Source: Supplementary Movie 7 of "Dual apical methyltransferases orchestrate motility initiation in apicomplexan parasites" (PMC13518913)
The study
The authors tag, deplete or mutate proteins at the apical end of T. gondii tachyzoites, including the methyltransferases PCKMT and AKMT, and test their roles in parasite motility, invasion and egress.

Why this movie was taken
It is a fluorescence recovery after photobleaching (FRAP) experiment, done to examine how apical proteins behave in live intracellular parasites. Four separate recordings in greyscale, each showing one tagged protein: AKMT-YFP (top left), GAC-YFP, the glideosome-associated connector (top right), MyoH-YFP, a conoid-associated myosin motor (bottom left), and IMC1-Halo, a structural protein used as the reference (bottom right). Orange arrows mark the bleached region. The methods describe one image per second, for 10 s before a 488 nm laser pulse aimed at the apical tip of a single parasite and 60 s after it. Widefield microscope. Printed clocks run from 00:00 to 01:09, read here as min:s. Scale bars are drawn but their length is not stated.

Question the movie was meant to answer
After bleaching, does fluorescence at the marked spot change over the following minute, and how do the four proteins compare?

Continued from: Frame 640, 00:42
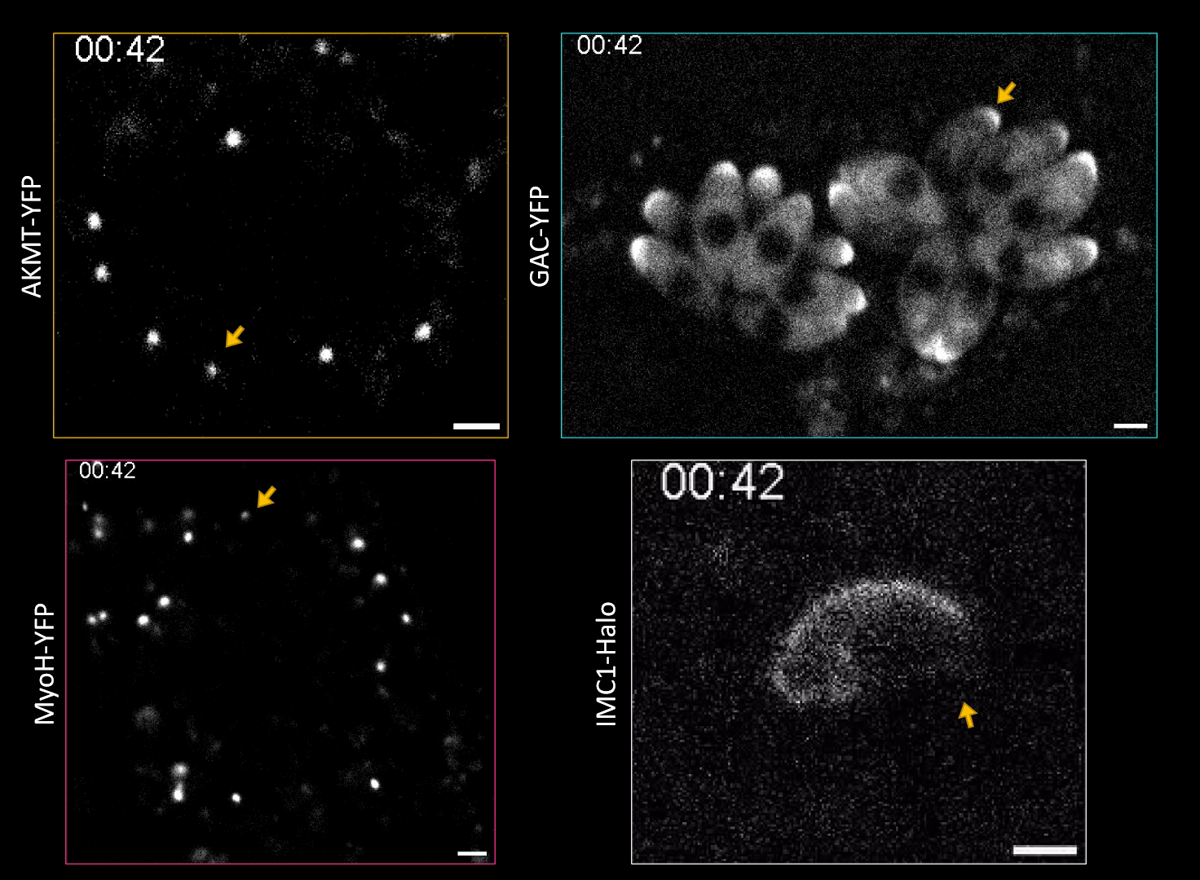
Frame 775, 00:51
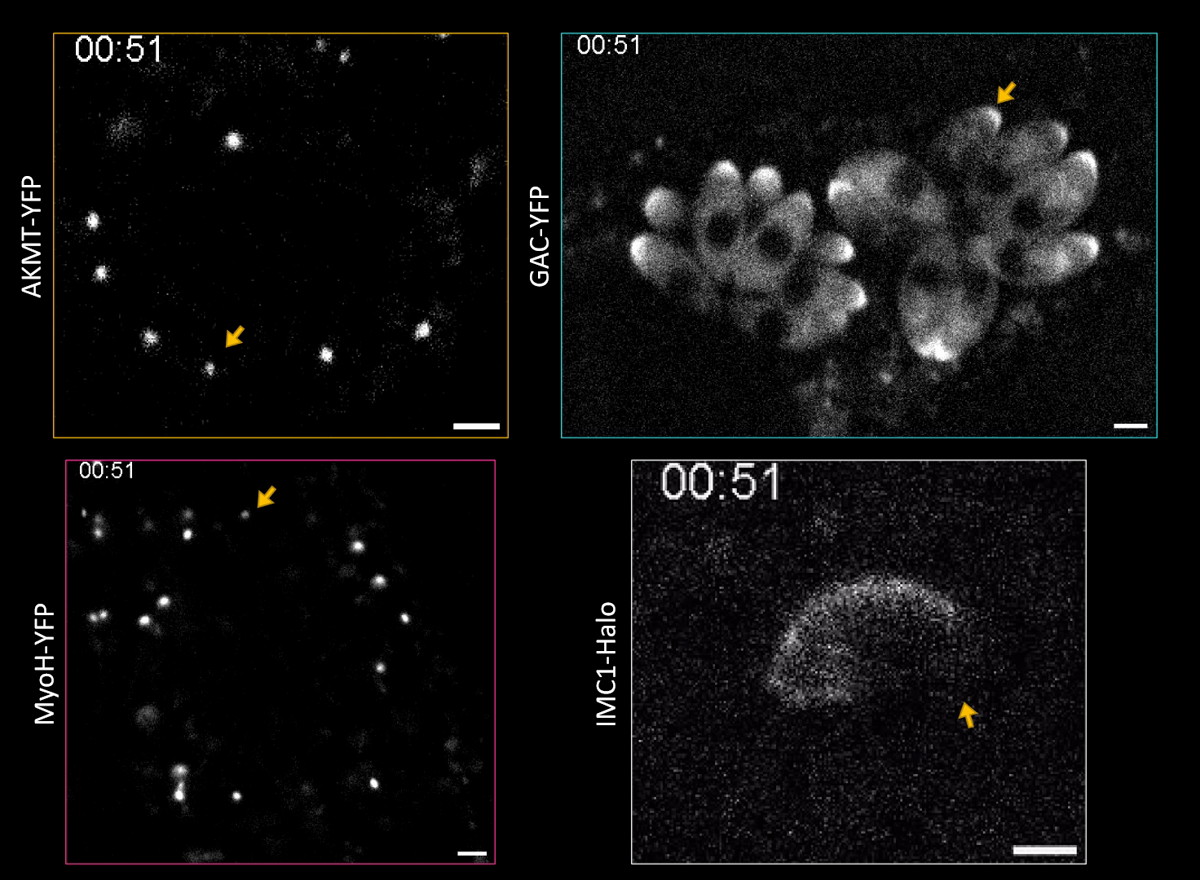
The bleached tips hold their partial recoveries through 41 s after the pulse. AKMT's spot flickers near 30% and MyoH's near 25% of their displayed pre-bleach signals, without net gain. Their unbleached neighbours keep losing brightness, so the bleached tips make up a growing share of what their neighbours show. With AKMT or MyoH arriving and leaving at similar rates, or a little resupply offsetting the fading, the spots would look like this. MyoH's recovered quarter shows that some of the motor can be replaced, while the missing part could be anchored motor or a supply already bleached.

GAC keeps its cap. The bleached parasite's cytoplasm is no fuller than at 42 s, and the dark nuclear areas of nearby parasites blur or sharpen, so those cells are probably shifting slightly through focus.

IMC1's surviving arc has moved with the sliding parasite but ends at about the same place along the cell, and the bleached side stays dark. The network therefore shows no detectable spreading of subunits along the cortex, while the weakening inner loop probably reflects fading, focus or tilt.

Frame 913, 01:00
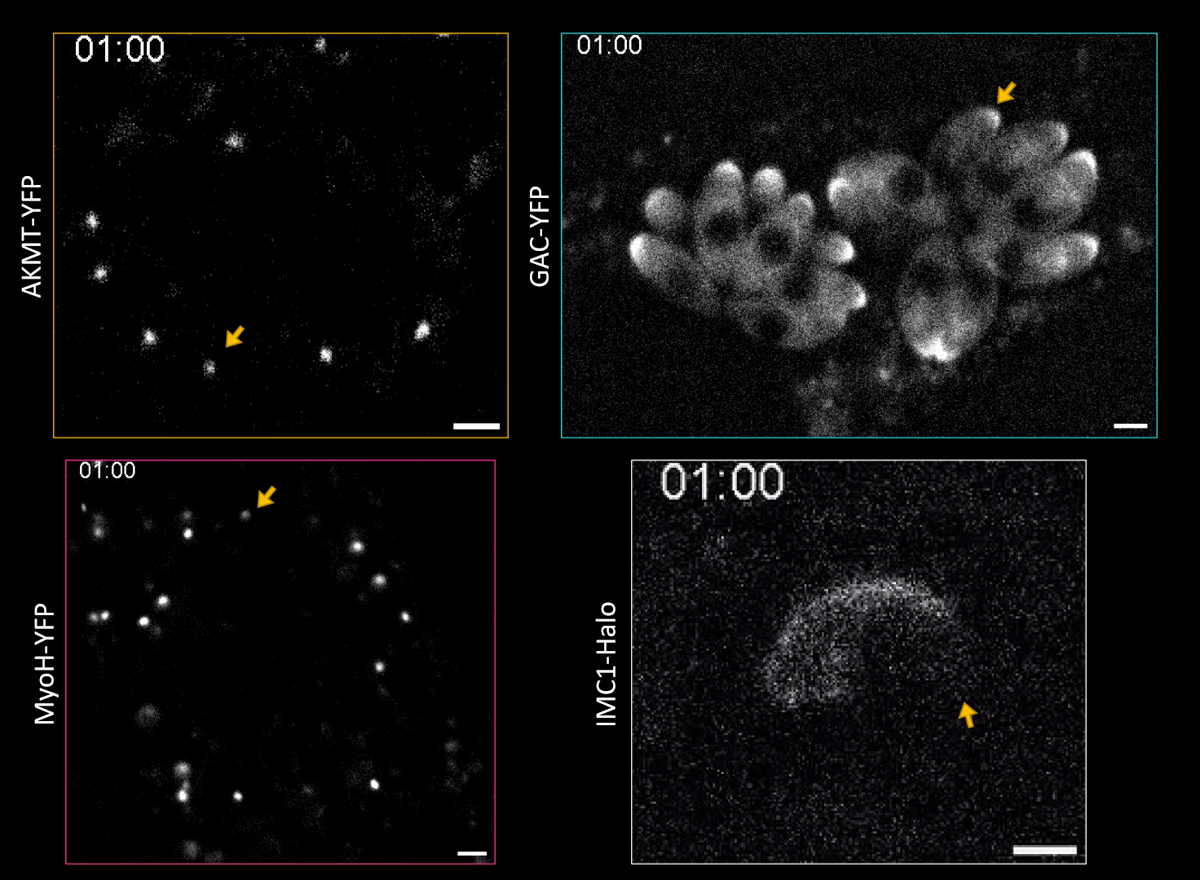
The bleached tips keep their partial recoveries 50 s after the pulse, and the small changes here look more like fading, movement or focus drift than new recovery. AKMT's bleached spot now looks closer to its neighbours because those have dimmed: the most isolated tip drops from about three quarters to less than half of its starting signal in this interval, others fall less, and two near the target and at the edge of the group hardly change. This continues a decline already under way, and it is too uneven to be fading alone, so tilt or focus probably adds to it. I would not read it as new AKMT binding at the target, or as calcium-triggered release elsewhere.

MyoH's spot stays near a quarter of its displayed pre-bleach signal while unbleached tips sink to around 70%, so the motor's recovery is small but stable.

GAC's cap persists over a still-dim cytoplasm. In the other vacuole, one parasite's apex narrows and another dark, probably nuclear, area comes into view, so those cells are probably tilting or shifting through focus.

IMC1's surviving arc is dimmer and more diffuse. The slight haze past its end forms no distinct cortical line, and the bleached side stays dark, so the network still shows no convincing refilling.

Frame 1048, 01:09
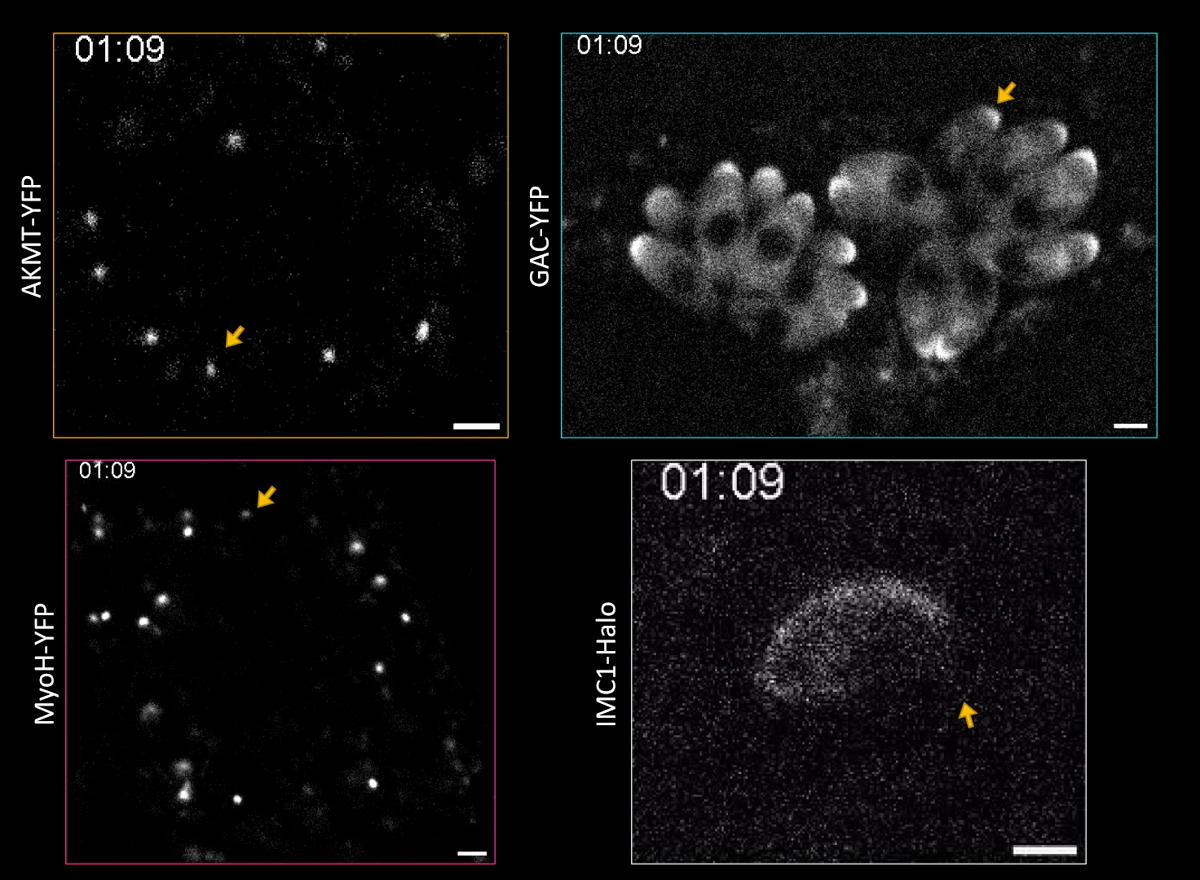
The parasites finish the minute with no clear further gain at the bleached sites. AKMT's spot holds just under 30% of its displayed pre-bleach signal at 1:09, 59 s after the pulse, while most unbleached tips have lost a third or more of theirs. MyoH's spot remains a distinct point at a little under a quarter, with its neighbours near 70%. GAC's cap stays distinct over a dim cytoplasm, and IMC1's arc still stops short of the bleached side.

Together, the recordings show GAC returning within a second or two, AKMT over roughly 10 to 15 s, MyoH over roughly 15 to 20 s to a similar modest level, and IMC1 not detectably. Thus, even without visible egress, some GAC, AKMT and MyoH probably exchange at the apex. MyoH's return means that the conoid is not a permanent anchor for every motor molecule, although most of its signal is still missing, while IMC1 behaves like a stable scaffold. With one target per protein, saturated tips before the pulse and unequal fluorescent reserves, the plateaus do not measure immobile fractions.

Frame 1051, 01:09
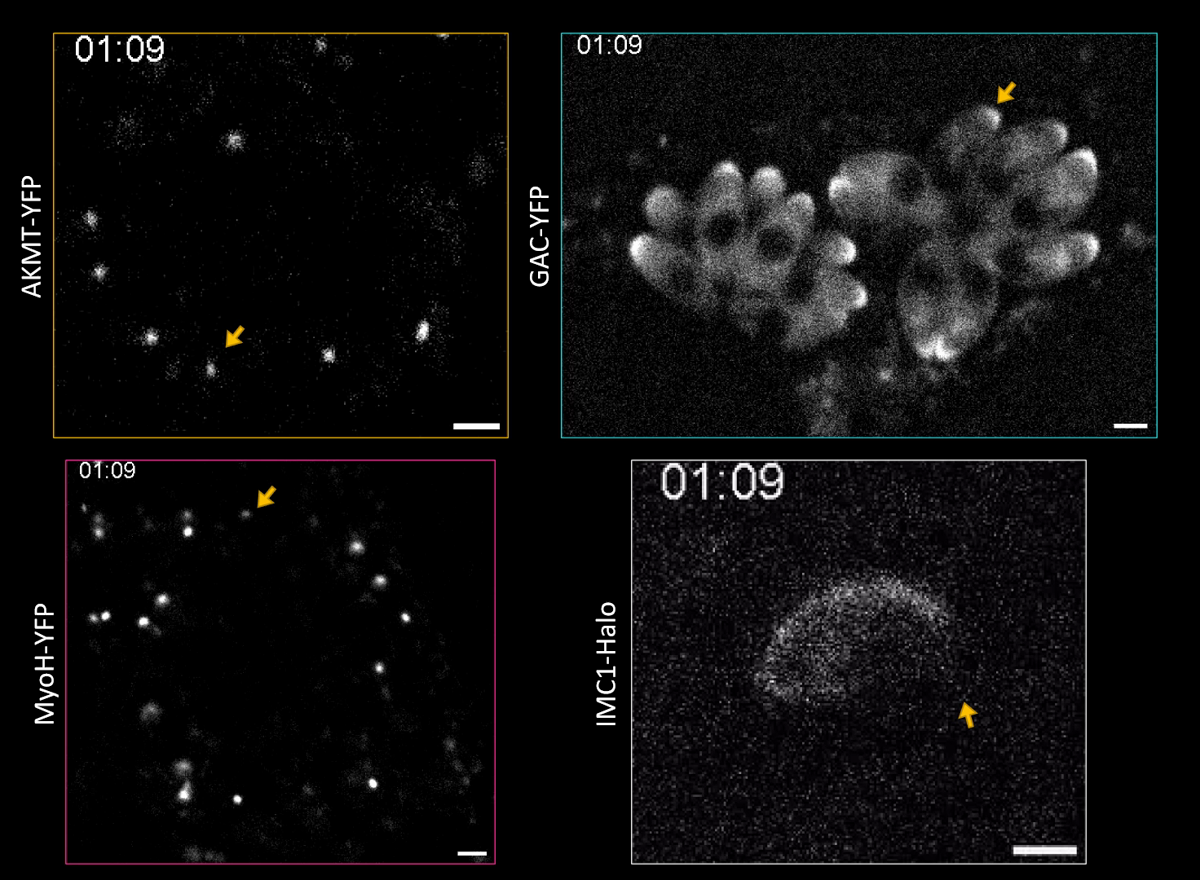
The parasites show nothing new here: the clock still reads 1:09 and all four recordings look unchanged, so this is the same time point held on screen. It cannot be counted as further evidence that AKMT, MyoH or GAC has reached a plateau, or that IMC1 is stable.

The last state therefore stands. The bleached apex has a distinct GAC cap over dim cytoplasm, a partly restored AKMT spot and a somewhat smaller MyoH spot, while the bleached IMC1 cortex is still unfilled. This ordering fits an apical complex in which a connector, a regulatory enzyme and part of the motor exchange at different speeds on a largely fixed cortical scaffold. What holds back the rest of AKMT and MyoH, firm anchoring or a bleached supply, is not settled. Exchange of IMC1 over many minutes, for example through new synthesis, remains possible because the recording ends 59 s after the pulse.

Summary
Tachyzoites keep motility proteins at the apical end. From other work, MyoH moves actin there, GAC links actin to adhesins, and AKMT helps activate movement. These intracellular parasites showed no egress. From 0:00 to 0:09, AKMT and MyoH formed compact tip spots, GAC formed caps above a cytoplasmic pool, and IMC1 lined the cortex. The pulse, first seen at 0:10, removed the targeted signals, including most of that parasite's GAC, and clipped one flank of its neighbour.

GAC returned first: its cap regained nearly half its displayed signal by 0:12, presumably because fluorescent molecules diffused in and bound. AKMT reached about a fifth by 0:16 and 30% by 0:24, then levelled off. MyoH rose from nothing at 0:10 to nearly 20% by 0:24 and about 25% by 0:33, so it lagged AKMT but ended close to it. IMC1's bleached side stayed at 15% or less to 1:09. That parasite slid slowly away from the fixed arrow after about 0:16, by roughly an eighth of its length, so late frames must be judged by the surviving arc. Unbleached signals faded in all four recordings.

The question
Partly answered. Fluorescence changes differently at the four sites: GAC returns within a second or two, AKMT partially over roughly 10 to 15 s, MyoH partially over roughly 15 to 20 s, and IMC1 not detectably. Comparing 0:00, 0:10 and 0:33 shows this best, and 0:12, 0:16 and 0:24 give the timing. So GAC and some AKMT and MyoH probably exchange at the tip, while IMC1 stays in place.

The movie does not give true exchange rates or immobile fractions. Each protein has one target, the bleached areas and remaining supplies differ, and the display saturates bright tips and cuts off faint signal. Fading, focus and movement affect later frames. YFP can also recover from a reversible dark state, which TMR on a Halo tag hardly does (PMC4169462), so IMC1-Halo, whose dye is not stated here, may not control for this.

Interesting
1. The cap of the parasite beside the GAC target was untouched at 0:10 but lost about a quarter of its signal by 0:11, as its bleached flank refilled. Mixing within that cell explains this better than sharing with the target, and it supports exchange at the cap within a second. Moderate confidence. Bleaching only the cytoplasm while following the cap would test it. Slow sharing between sisters, known from other work (PMC5477499), was not seen clearly.

2. IMC1 signal inside the parasite forms a loop near the unbleached end, faintly visible before the pulse and clear from about 0:16 to 0:42. It could be a forming daughter's scaffold, or cortex seen at a tilt. Low confidence. Z-stacks with a daughter-bud marker would distinguish these.

3. The bleached AKMT and MyoH spots hold nearly level after 0:33 while their unbleached neighbours fade, MyoH tips to about 70% and several AKMT tips to 40 to 50%. Slow continuing exchange could offset fading at the bleached tips, or focus and tilt could affect tips unequally. Low confidence. Many targets, a stable apical marker in a second channel and a no-pulse control would separate these.

